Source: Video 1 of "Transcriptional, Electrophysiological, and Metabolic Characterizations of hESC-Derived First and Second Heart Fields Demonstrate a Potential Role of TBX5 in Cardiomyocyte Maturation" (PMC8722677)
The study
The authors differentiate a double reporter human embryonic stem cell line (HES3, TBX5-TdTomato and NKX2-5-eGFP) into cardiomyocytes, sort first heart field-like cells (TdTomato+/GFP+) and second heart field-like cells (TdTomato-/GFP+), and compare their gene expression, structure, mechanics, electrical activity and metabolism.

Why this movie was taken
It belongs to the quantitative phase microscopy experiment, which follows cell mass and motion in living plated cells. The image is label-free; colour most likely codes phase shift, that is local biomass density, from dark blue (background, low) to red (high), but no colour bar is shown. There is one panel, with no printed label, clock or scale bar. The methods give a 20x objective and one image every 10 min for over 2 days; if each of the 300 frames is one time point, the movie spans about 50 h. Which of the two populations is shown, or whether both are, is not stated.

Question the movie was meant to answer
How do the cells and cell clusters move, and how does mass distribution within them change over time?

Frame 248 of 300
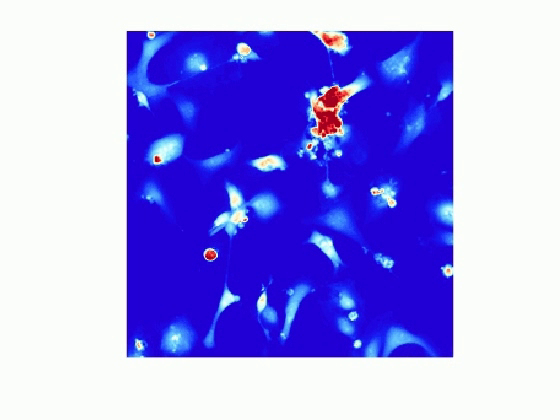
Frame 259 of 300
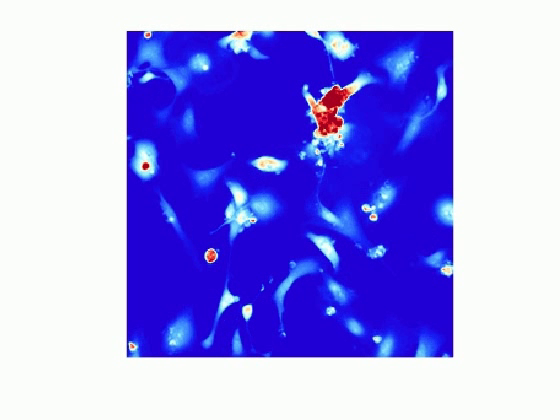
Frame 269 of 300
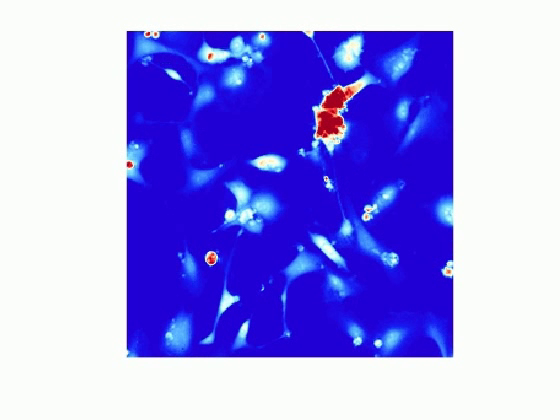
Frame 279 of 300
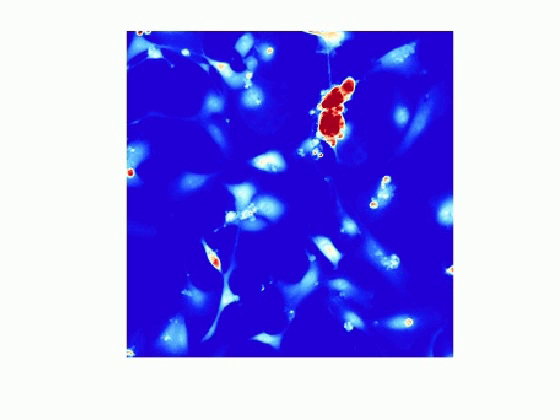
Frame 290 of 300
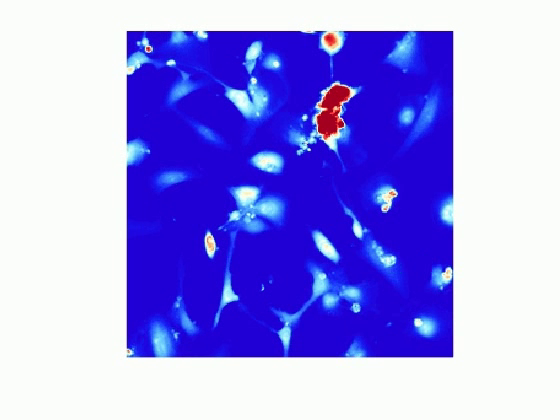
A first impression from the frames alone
A sphere that stayed round for about 43 h elongates when a hub process lies close to it. Seen in frames: the sphere stays round at one place through about frame 265. The hub's lower-left filament ends near it around frames 257-269, and by 274-279 the sphere has become a spindle, later an oval shifted upward. The notes record the awakening but not this proximity. Inference: touch, deposited matrix or a local cue from the hub cell may have restored adhesion. Passive recovery is equally possible. Long rounding followed by recovery is unusual, since another round cell at right broke down abruptly near frame 205.

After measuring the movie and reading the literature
Long-round heart cell stretches without visible prior touch
One heart-type cell that stayed round for about 45 hours moved and thinned before any clear touch by the process thought to wake it, and 0 of 16 earlier close encounters with other cells had made it stretch, so proximity in still images is not evidence of a wake-up signal.

The first reader saw a cell that stayed round for most of the recording and stretched late, near a process from the hub, and proposed that the hub restored its adhesion. The late stretching is real, in one cell. The proposed cause is not supported, and no cause can be tested here, because adhesion was not imaged and there is no control movie.

The cell was followed in all 300 frames. After a slightly oval start it stays compact for about 44-45 h, with median aspect ratio 1.14. In the paper's fluorescence image of this field its position is GFP-positive and faintly TdTomato-positive, so it is an NKX2-5-positive cell rather than debris. At frame 269 it moves, at 270 its core thins, at 272 it lengthens, and by 279 it is a spindle of aspect ratio 2.36; it later partly re-rounds. There is no global shift.

The hub's short spike is 14 px or more away in frames 252-260 and about 25-32 px away as the cell begins to stretch; it comes near only after 284. A second process, a long strand, clearly meets the cell from frames 273-274, after onset. This order is not airtight: at a near-noise threshold a faint link to the strand appears at 267, 269 and 270. The same link appears in 8 frames between 201 and 264 with no shape change.

Nearness alone does not explain the event. Counting only substantial neighbours, 0 of 16 earlier contacts and 0 of 20 approaches within 6 px led to sustained elongation. A flat cell passing on the left at onset was no closer than neighbours in 62% of earlier windows. Against my reading, the two other round cells I examined both changed shape around encounters: one elongated after a neighbour joined it, the other drew out a tail as a neighbour left, then re-rounded and later broke down.

I favour delayed spreading that needs no neighbour signal, at about 0.6; that the trigger is internal is inferred. The paper does not discuss the event in the passages read, but Fig 2F shows an FHF cell going from dense oval to spindle in 12 h, and no other supplementary figure concerns this experiment. The nearest known work tracked smooth muscle cells that round for 1-3 days and then spread at varying times or die; adult cardiomyocytes do so from about day 3. What is left is one more instance, and a caution that proximity in stills looked causal and was not borne out frame by frame.

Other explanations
(1) Touch or local cue from the hub spike: about 0.03. For: same neighbourhood. Against: gap 14 px or more before 261, and growing at onset.
(2) Thin contact with the long hub-to-triangular-cell strand started it: about 0.15. For: faint links at 267, 269, 270, gap only 9-11 px at 269-273, tip later joins it. Against: the same faint link in 8 frames of 201-264 (and 59 of 134 overall) without elongation; first movement is straight down rather than sideways; clear link only from 273-274.
(3) The passing left cell conditioned the substrate or touched briefly: about 0.15. For: closest approach spans onset; two other round cells changed around encounters. Against: 62% of earlier windows were equally close; 0 of 20 near bouts led to elongation.
(4) Drift, swap or splice: about 0.03. Against: continuous track, static bead, no global shift.
(5) Post-mitotic recovery: not favoured; about 45 h is too long and no division is seen.

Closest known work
NEAREST: PMC5088226 (opened, passages): tracked smooth muscle cells round up for 1-3 days, then spread by elongated processes or lamellipodia at varying times; some die while round. Same: long rounding, process extension, mixed fates. Different: smooth muscle, serum-induced, native elongated start.
PMC5161327 (opened, passages): adult rat cardiomyocytes round down and extend pseudopodia from about day 3, 14.7% by day 6, trigger called unknown. Different: adult rat, population counts, no neighbour test.
PMC6310885 (opened, passages): isotropic or anisotropic spreading, variable between cells. Different: freshly plated fibroblasts and cancer cells, minutes.
PMC7463699 (opened, passages): QPI of spreading fibroblasts, FAK loss gives bipolar shape. Different: fibroblasts, depletion.
LEFT AS NEW: only one more instance, in a human stem-cell-derived NKX2-5+ cell, with frame-by-frame neighbour gaps. No paper on a neighbour process waking a long-round cardiomyocyte came up.

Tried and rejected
Hub-spike contact first: rejected. Strand contact first: not cleanly settled; absent at G>8 until 273, present at near-noise G>4 at 267, 269, 270. Nearness as sufficient trigger in this cell: rejected, 0 of 16 and 0 of 20 strict bouts, 0 of 15 and 0 of 19 loose. Left cell's pass as unusual: rejected, 62% of earlier windows equally close. Drift, splice, swap: rejected. Rising skirt activity before onset: not usable, ring measure catches neighbours, only 79 isolated frames. Recovery rate of all round cells: tracks mix cells, so no rate claimed. Matching Fig 2F to this cell: not established.

